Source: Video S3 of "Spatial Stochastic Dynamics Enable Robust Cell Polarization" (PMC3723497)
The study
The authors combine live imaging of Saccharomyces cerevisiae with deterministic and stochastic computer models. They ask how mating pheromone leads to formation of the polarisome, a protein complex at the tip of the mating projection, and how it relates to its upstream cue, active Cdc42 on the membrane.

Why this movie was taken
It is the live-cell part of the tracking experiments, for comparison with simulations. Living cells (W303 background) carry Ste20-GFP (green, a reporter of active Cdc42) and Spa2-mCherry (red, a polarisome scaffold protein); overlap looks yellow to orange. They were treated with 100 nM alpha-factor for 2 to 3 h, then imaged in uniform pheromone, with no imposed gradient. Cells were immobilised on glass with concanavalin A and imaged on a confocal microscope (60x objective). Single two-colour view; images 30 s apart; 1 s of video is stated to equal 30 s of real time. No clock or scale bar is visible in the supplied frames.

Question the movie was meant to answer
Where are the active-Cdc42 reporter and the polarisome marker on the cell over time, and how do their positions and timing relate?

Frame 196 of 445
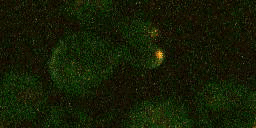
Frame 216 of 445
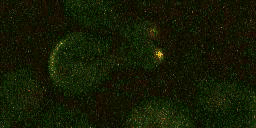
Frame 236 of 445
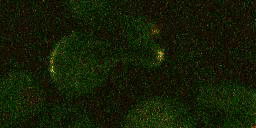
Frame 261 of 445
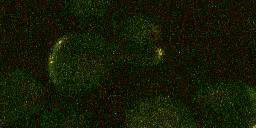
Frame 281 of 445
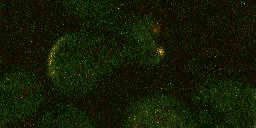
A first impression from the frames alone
One cell transfers its main front to the opposite pole without the patch travelling between them. Seen: the projection tip keeps a strong compact Ste20/Spa2 patch for about the first half. From about 216 it shrinks while the far rim brightens, gains Spa2 and holds the only strong polarisome from about 336. No patch is seen moving along the sides or neck, so the front is rebuilt at the other end rather than wandering there. Known: Cdc42 polarity circuits often compete for limited components, and prolonged pheromone can produce successive projections. Inference: slow competition through the shared cytoplasm, with both ends occupied for many minutes, unlike a fast winner-take-all switch. A cue that jumps to the opposite side was a simulated input in this study; here a similar reversal arises in uniform pheromone.

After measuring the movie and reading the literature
Yeast front rebuilt at opposite end
In steady mating pheromone, one filmed yeast cell slowly loses the growth machinery at its old tip while a new site gathers at the opposite end with no visible slide around the edge, which is the event its authors selected and reported.

What cannot be settled comes first. Whether the new front starves the old one needs a perturbation, repeat cells and depth imaging, none of which this movie has. The one test available came out mixed: once the neighbouring cell's fading and a linear trend are removed, Spa2 at the two ends is modestly anticorrelated (r=-0.39) and Ste20 is not (r=0.00). Fast fluctuations at the two ends are unrelated.

What is seen, in one cell, is as the first reader described. The cell begins with a compact Ste20/Spa2 patch on its projection tip and ends with its main polarisome on the far side of the round body. Tip Spa2 falls to 18% of its start while body fluorescence falls only to about 72%. The far rim gains signal against that bleaching, and its Spa2 narrows from a crescent of about 64 degrees to about 20. Its red is stronger than bleed-through would give. The change begins earlier than stated, near frames 60-105. Both ends hold at least a quarter of their Spa2 for 22.5 min, though both exceed half for only 1.5 min.

No patch is seen to travel. The outline kymograph shows two fixed bands. Added test spots of 40 units were always found, and in 5.5-minute averages stationary spots of 12 units were always found, against 170-190 at the occupied ends. Fainter, faster or out-of-plane patches would be missed.

Some measurements weaken the reading. A neighbouring tip fades in parallel and its spot broadens, and both tips brighten together near frame 410. Focus therefore probably exaggerates the tip's decline, although this cell's own spot does not broaden.

The event is already in the paper. Its caption says cells forming a second projection were selected. Fig. 5A appears to show this cell, Fig. S11 plots two fixed, overlapping bands, and Fig. S13 gives overlap times of about 10 min median, up to about 32. Early in the rise Ste20 leads Spa2 by about 4 min, as the authors say. The simulated jump is the counterpart of this experiment, not a contrast to it. The two other live movies keep one end throughout, but at a lower pheromone dose. Abandoned first projections at high pheromone were described in 2008.

Verdict: real, ordinary and already reported; competition as its cause is untested.

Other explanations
1. Focus drift or bleaching makes the tip fade. For: the neighbour's tip fades in parallel and its spot broadens from 52 to 82 px, as defocus would give; near frame 410 both tips brighten together (Spa2 x1.48, x2.19) while the rim peak rises 1.28x. Against: this cell's tip spot does not broaden (61 to 38 px), bodies bleach only about 30%, and the rim gains. Probably part of the loss; about 8% as the whole.
2. Timed or feedback-driven dismantling independent of the new site. For: no fast coupling, none for Ste20; the paper cites oscillatory dynamics. Against: the Spa2 partial anticorrelation. About 45%; not separable from competition.
3. Travel along the top or bottom surface, or as a faint patch. Against: both sites coexist. About 5-7%; needs z-stacks, which do not exist here.
4. Two cells or a septum. Against: continuous outline and neck cytoplasm, and the authors treat it as one cell. No membrane marker to test it. About 3%.
5. Rim red is bleed-through. For: one neighbour's cytoplasm has red/green about 0.5. Against: the rim ratio is higher in every window and rises. About 2%.

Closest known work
PMC3723497 (opened; nearest): same event, probably same cell, with kymograph and overlap times. Left as new: only the neighbour's parallel fading and the weak coupling test, which are cautions rather than findings.
PMC2586657 (opened at passages): above 50 nM pheromone, cells abandon a misaligned first projection and form a second; scored by shape over hours, no patch dynamics.
PMC8824340 (opened at passages): wild-type cells make a second projection in prolonged treatment; end-point counts.
PMC8116050 (opened at passages): competition slows near saturation so sites coexist; budding cells and models.
PMC4831791 (opened at passages): several moving Spa2 spots coalesce early in polarisation; different stage.
PMC9027094 (opened by keyword; only a reference matched).
PMC4728132, PMC10569529 (abstract only): rapid resolution to one site; relocation by assembly and disassembly.
PMC3571874 (gradient-direction changes): not in the open collection, so not checked.

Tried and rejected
Anticorrelation of -0.86 as proof of competition: rejected, two opposite slow trends produce it. Reversal starting at 216: rejected, the rim rises from about 60-105. My earlier suggestion that Spa2 arrives with almost no delay: dropped, since at 20-30% rise Ste20 leads by 3.5-4 min with ranges above zero, in line with the authors, although at 50-70% the ranges include zero. Both ends strongly occupied for many minutes: narrowed, above half level it is only 1.5 min. Rim red as bleed-through: tested and rejected. The tail of a check failed for memory; S5 and S7 were measured later in a check, S4 judged by eye.

